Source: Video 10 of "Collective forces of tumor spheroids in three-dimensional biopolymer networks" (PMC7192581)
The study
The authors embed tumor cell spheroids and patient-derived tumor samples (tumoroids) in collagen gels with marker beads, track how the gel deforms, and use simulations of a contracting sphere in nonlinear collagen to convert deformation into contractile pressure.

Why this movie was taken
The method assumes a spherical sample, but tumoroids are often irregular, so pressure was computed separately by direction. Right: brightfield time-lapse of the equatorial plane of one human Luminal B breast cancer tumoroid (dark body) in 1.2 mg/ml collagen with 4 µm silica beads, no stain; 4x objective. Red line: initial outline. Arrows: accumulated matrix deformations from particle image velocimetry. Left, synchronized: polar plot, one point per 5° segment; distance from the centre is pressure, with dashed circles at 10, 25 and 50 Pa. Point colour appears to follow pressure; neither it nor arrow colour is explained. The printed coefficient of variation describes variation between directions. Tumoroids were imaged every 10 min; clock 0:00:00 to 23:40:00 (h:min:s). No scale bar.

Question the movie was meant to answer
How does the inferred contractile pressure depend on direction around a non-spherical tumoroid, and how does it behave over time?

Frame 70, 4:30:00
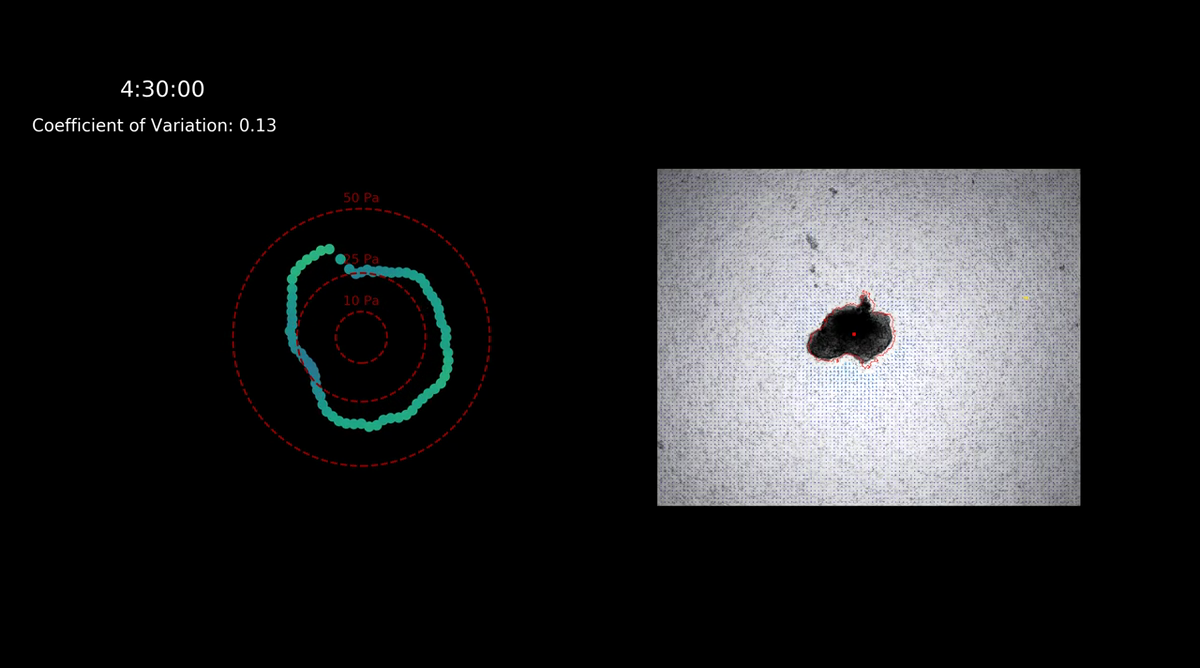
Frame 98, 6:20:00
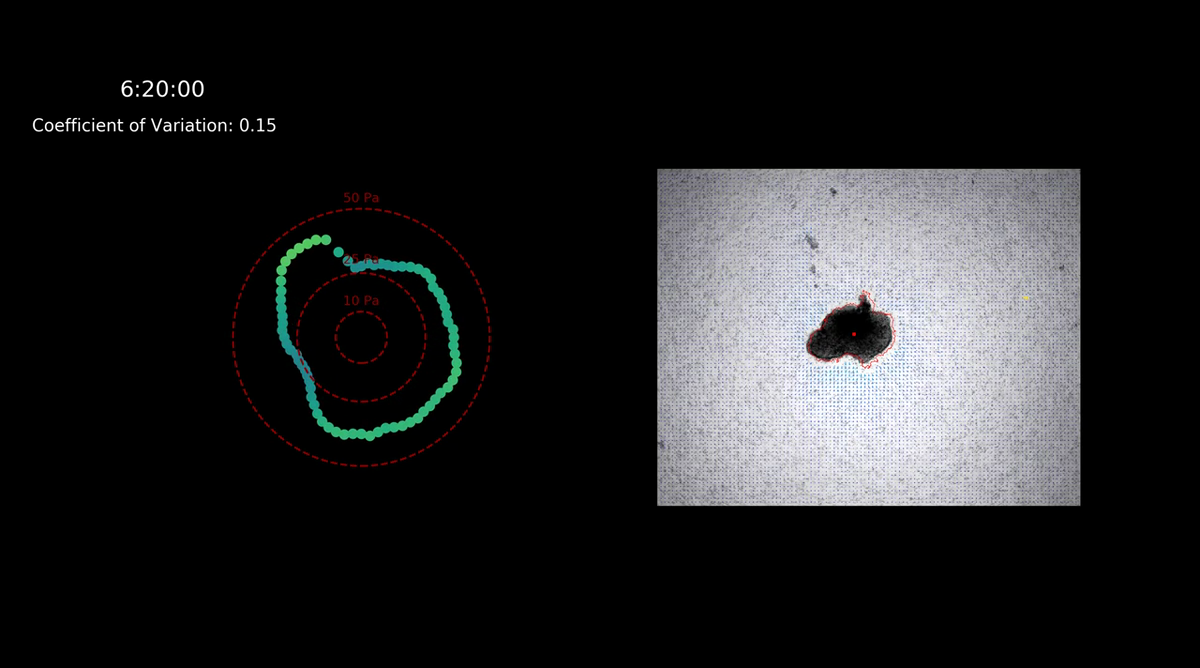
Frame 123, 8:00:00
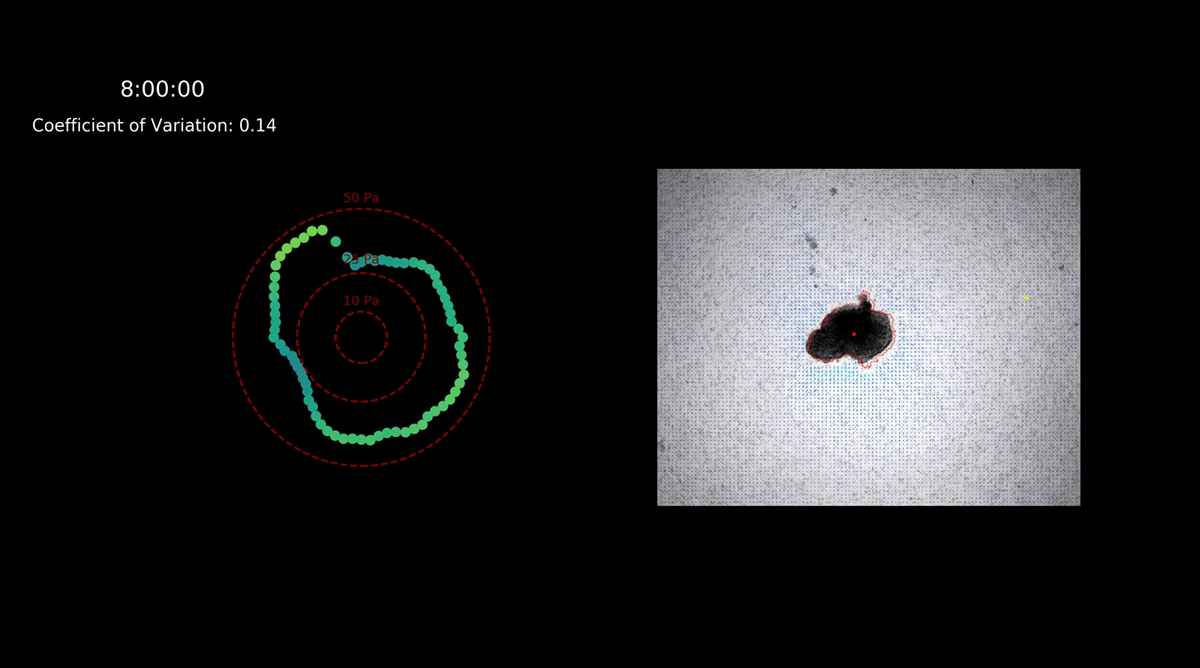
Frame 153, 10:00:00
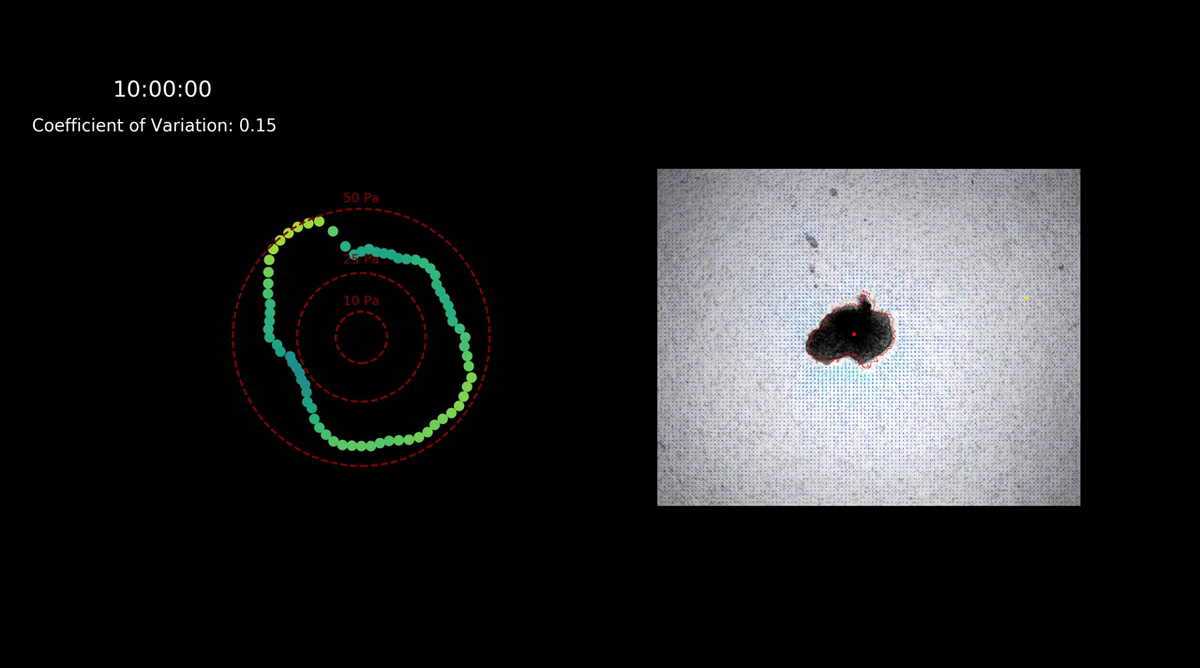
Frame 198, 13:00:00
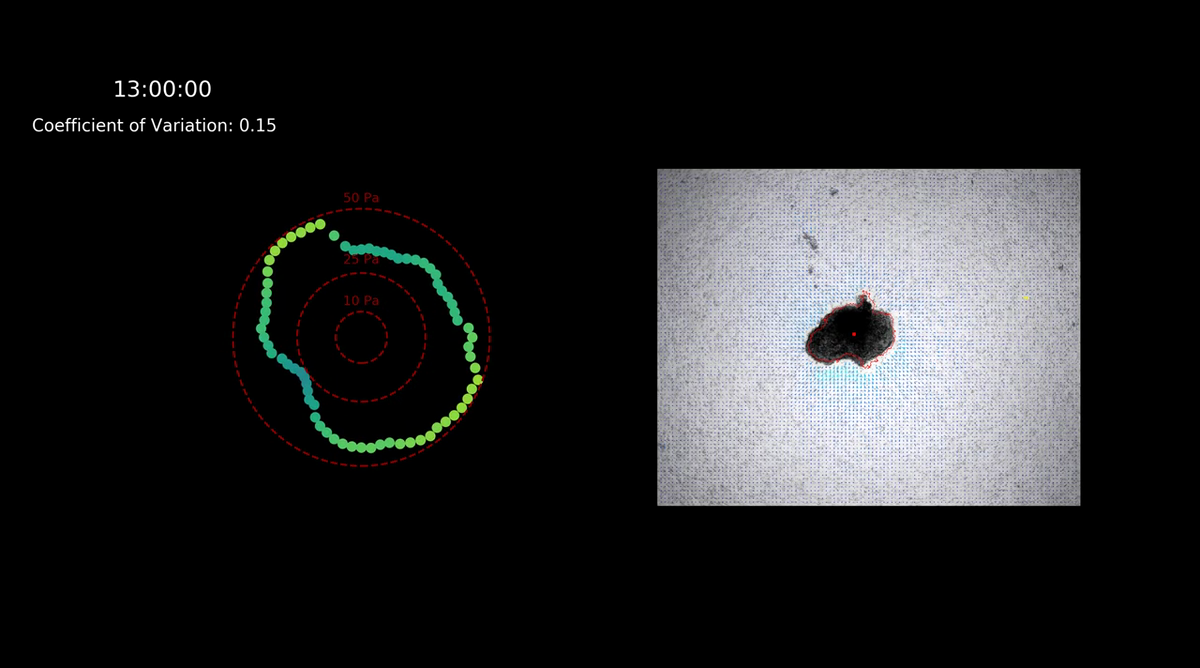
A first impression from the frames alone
The body spreads by about a fifth while its matrix is drawn inward. Seen: projected area rises about 5% by 8:00 and about 19-20% by 19:00, then holds. Over the same period inward matrix displacement and inferred pressure increase. Established: glioblastoma spheroids can expand while collagen moves toward them (cited in the notes). Inference: surface cells may spread out along fibres they reel in, or surface tension may fall so a thick body flattens. Area growth ends as mean pressure levels off, so the two may be coupled. Growth, flattening and spreading cannot be separated in one brightfield plane.

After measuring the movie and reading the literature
Tumour piece grows outward after pulling matrix in
One breast tumour fragment in collagen does most of its pulling on the gel in the first eight hours and then widens by about 13 percent, mainly on two sides, while the gel stays drawn towards it; the cause was not tested.

What could not be tested comes first: without a z-stack or inhibitors, neither volume nor cause can be established, and tilt of one lobe stays possible.

A fragment of human Luminal B breast tumour sits in collagen and pulls the gel towards itself. The first reader saw its outline widen by a fifth meanwhile, and suggested the two are coupled because both level off together.

The widening is real but smaller. Projected area stays flat for seven hours, is up about 1% at 8 h, 8% at 13 h and 14% at 19 h, then holds near 13%. It is positive at five of five thresholds, from 8 to 16%. The left lobe advances about 11 pixels and the concave underside 7 to 8, while the right flank ends where it began. The image softens over the day, but blurring the first frame similarly does not enlarge the outline.

The coupling is not supported. Pressure read from the authors' plot has made 86% of its rise by 8 h, when area has hardly changed. Sectors that advance more do not reliably differ in pressure.

Other movies make outward growth with inward matrix motion look ordinary. It was measured in three of three raw movies (6, 12, 4). The outline also widens in video 8, but by only about 5% in video 9, where arrows show strong inward motion. The flat first phase does not repeat in video 6, the only other tumoroid opened, which widens from the start.

Cause is inferred and evidence is mixed. In video 6 light absorption ends 22% higher, favouring added material, and cells protrude from the rim. But absorption there first falls 5% while area grows, and in video 10 total absorption barely changes as the left lobe becomes brighter, which leans to local thinning. The authors' doubling of cells was measured in U87, not tumoroids.

The source paper shows the movie and discusses growth without outward matrix motion, but I found no area curve in its text or in the figures opened. The nearest paper followed spreading and collagen contraction in three human tumour explants, one from breast. Spheroids that grow while pulling collagen in, and drug-treated ones that expand against inward collagen, are also in print. This is one more sample of a known behaviour; what is left as new is a delay between pulling and widening, in one tumoroid of two.

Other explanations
1. Flattening of a thick body as surface tension falls. For: left lobe brightens as it advances, optical density in video 10 barely changes, video 6 loses optical density early, solidity rises in video 10. Against: the core of video 10 darkens and optical density in video 6 later grows with area. 0.3, possibly a local contribution alongside growth.
2. Focus drift, tilt or rotation. For: edge and bead contrast soften. Against: simulated blur does not raise half-contrast area; growth is confined to left and underside; video 6 widens with crisp edges. Tilt of the lobe is untested and needs a z-stack. 0.1.
3. Segmentation or overlay artefact. Against: gain at 5 of 5 thresholds; new edge visibly outside the red outline. The same kind of segmentation finds early shrinkage of 2-3% in video 12 and only about 5% gain in video 9. 0.05.
4. Area and pressure plateaus coupled. Against: pressure is near its plateau by 10-12 h, area at about 19 h. Edge advance and local pressure correlate weakly and negatively in 4 of 4 time points (rho -0.13 to -0.34, p 0.10 to 0.55; 24 dependent sectors). Video 9 shows strong arrows with little area gain. For: in video 6 both slow late. 0.1.

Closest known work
Nearest: PMC11078555 (Blauth 2024; passages read): three human tumour explants, one of them breast, contract collagen while their area spreads. The breast explant's spreading levels off after 20 h while contraction continues to 80 h; another explant shows a negative relation between cell escape and local displacement. Differs: explants lie on top of collagen, and the order at the end is reversed.
PMC4896628 (Kopanska 2016; passages read; cited by the source): CT26 spheroids enlarge over 24 h while collagen farther out is pulled in, 'simultaneous pushing and pulling', ascribed to proliferation. Differs: mouse colon line, round spheroids, nearest collagen pushed outward.
PMC11069407 (passages read): drug-treated glioblastoma spheroids expand from 135 to 146 um radius while collagen moves in; ascribed to lower surface tension and cell-matrix interaction. Differs: drug-induced, 440 min.
PMC10585335 (passages read): lung cancer spheroids, displacement and spread area over time, negatively correlated.
PMC12442610 (passages read): breast spheroids wet coated substrates; 2D analogue.
Left as new: only the delay between pulling and widening in one embedded tumoroid.

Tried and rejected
First segmentation attempt stopped on a wrong panel position and the first crop cut off the left lobe; both redone. A first tracking script returned nothing and was replaced. Debris tracking in video 10 was too poor near the body late on (match 0.42-0.72) to check the authors' displacements. Edge advance against pressure by sector gave no reliable relation. Optical density was tried to separate flattening from growth and gave mixed results: for growth overall in video 6, against it early in video 6 and largely in video 10.

